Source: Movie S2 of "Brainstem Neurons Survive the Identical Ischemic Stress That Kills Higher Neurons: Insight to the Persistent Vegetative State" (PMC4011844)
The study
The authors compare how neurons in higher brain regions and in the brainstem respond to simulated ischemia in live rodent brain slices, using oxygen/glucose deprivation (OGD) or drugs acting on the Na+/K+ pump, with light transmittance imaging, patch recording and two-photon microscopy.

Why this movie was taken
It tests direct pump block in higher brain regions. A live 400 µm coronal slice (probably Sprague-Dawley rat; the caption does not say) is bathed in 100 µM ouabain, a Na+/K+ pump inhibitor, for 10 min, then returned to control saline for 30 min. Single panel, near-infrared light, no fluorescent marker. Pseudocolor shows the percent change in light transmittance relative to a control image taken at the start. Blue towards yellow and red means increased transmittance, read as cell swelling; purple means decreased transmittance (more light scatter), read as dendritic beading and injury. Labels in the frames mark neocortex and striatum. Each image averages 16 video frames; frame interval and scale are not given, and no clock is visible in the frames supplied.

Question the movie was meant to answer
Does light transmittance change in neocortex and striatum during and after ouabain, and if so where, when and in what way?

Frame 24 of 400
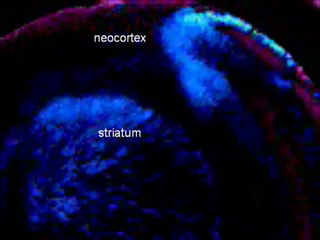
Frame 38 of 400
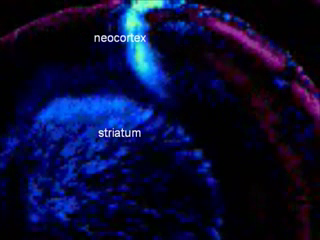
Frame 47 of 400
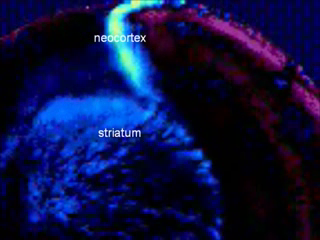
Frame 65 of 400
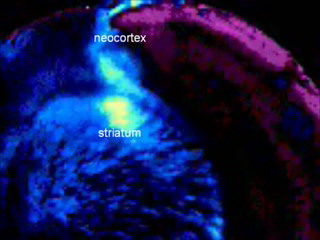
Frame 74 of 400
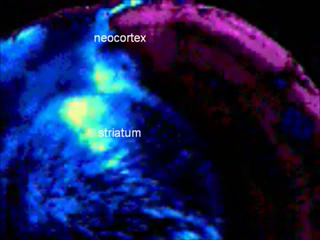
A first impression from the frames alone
Striatum ignites along a long stretch of its lateral border at once, not only where the cortical front touches it. Seen: foci along the border from the dorsolateral corner to about mid-height brighten together (frames 38-57), while the cortical band's deep tip meets only the corner. A front then leaves the border inward. Known: striatum in slices can generate its own depolarizations. Inference: border tissue reaches threshold by itself under pump block. Leaked K+ may help at the corner, or diffuse through the capsule along the whole border.

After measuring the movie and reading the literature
Striatum lights up along its cortex-facing edge
In one brain slice with the sodium pump blocked, a long strip of the striatum beside the white matter reached strong brightening almost in unison, before a wave moved inward, instead of lighting up in sequence from the one corner touched by the cortical wave.

Did the cortical wave simply enter the striatum at its dorsolateral corner? In this one slice under ouabain, mostly not, but the cause is untested: cutting the capsule, measuring K+ and imaging faster all lie outside the movie.

The movie is coarse. Its 400 frames hold 92 distinct images, about 26 s apart if the file covers 40 min (inferred). The event spans seven of them.

What is seen: 7 of 10 border segments, from the corner to about mid-height, reach half-rise at frames 45-49; the three ventral ones follow. I repeated this with three border placements and two depths. From the corner to 112 px, half-rise falls within 1.0 image in 6 of 6 settings, and at 80% rise the corner is last in 6 of 6. The same approach recovers an orderly cortical front at about 30 px per image, so a sweep from the corner should have taken more than three images. The brightening then moves inward. A background step in frames 47-51 is gone by the peak.

What went against it: at 20% rise the corner leads in 5 of 6 settings, and absolute thresholds are crossed there first. The corner is bright from frame 1, which biases both tests, but some early spread from the cortical tip is likely. Onset also runs ventrally below 112 px, and the capsule shows graded signal in the four dorsal segments. A single mid-border focus cannot be told from a strip at this sampling.

Why the rim ignites is inference. Cortex beside the border fired ventral first, yet groups 2-6 peak together and the ventral border is last. This disfavours capsule diffusion as the timer, but minutes-long lags leave room for K+ priming. One striatal neuron in Fig 3B3 depolarizes slowly, then abruptly, in ouabain, which fits a local threshold but says nothing of position.

Movie S1 (OGD) partly repeats the pattern: three adjacent border segments ignite in one frame step, then spread inward and along the border. There, depolarised cortex lies alongside and the border also spreads ventrally, so it does not establish independence.

The paper says the front goes through neocortex "and then through striatum" and dates striatal onset in OGD; the text read and Figs 1-3 do not describe the border. The nearest paper, PMC8094470, reports striatal SD in 9 of 9 OGD slices and separate striatal foci after cortical SD. What remains new is a strip-like start along the capsule under ouabain, in one slice.

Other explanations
1. Cortical wave enters at the corner and runs down the border. For: the corner band is continuous with striatal signal and early low-level brightening is corner-first. Against: no sweep delay at 50-80% rise. ~13% as sole cause; it probably adds at the corner.
2. K+ or glutamate diffusing across the whole capsule from cortex fired earlier, as an essential primer. For: lags of ~7-11 images (~3-5 min) over ~20-40 px are physically plausible; the ramp is steepest at the rim and fades within ~25 px. Against: adjacent cortex fired in ventral-to-dorsal order, yet groups 2-6 peak together at frame 56 and the ventral border, beside the earliest cortex, is last. ~35%, compatible with local ignition.
3. Edge artefact from swelling at a sharp border. For: static bright spots on the border from early frames in S1 and at the corner in S2. Against: transient (372 at frame 56, 35 at 74) that becomes a moving front. ~5% for the main event; more for the faint early brightening.
4. Lamp or display offset: excluded.
5. One mid-border point focus unresolved in time: ~30%, compatible with local ignition.

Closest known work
Nearest: PMC8094470 (opened). Rat coronal slices: striatal SD in 9 of 9 under OGD; under hypo-osmotic medium, a striatal focus in 4 of 9 and cortical SD invading from the ventral tip of the cortex in 3; striatal foci always follow cortical SD, by 1-2 min. Same: striatum ignites separately after cortex. Left as new: ouabain, and a strip along the capsule rather than a focus. Its Fig 2d focus map could not be viewed, so foci at the border are not excluded.
PMC5736969 (opened): striatal AD several minutes after barrel cortex in OGD; no site in passages read.
PMC3819273 (opened): same group; separate waves in thalamus and lateral hypothalamus; no striatal border.
PMC9259543 (opened): review; striatum SD-prone, no onset site.
PMC12867824, PMC8536653 (opened): no striatum match.

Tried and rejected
Lamp step at frames 47-51 as cause. Corner sweep as sole cause (no delay at 50-80% rise; the 20% test favours it). Capsule crossing ordered by cortical passage (order does not match). Held frames collapsed to 92 images. Arc placement as cause (3 placements agree). Ten searches found no onset along the capsule border.

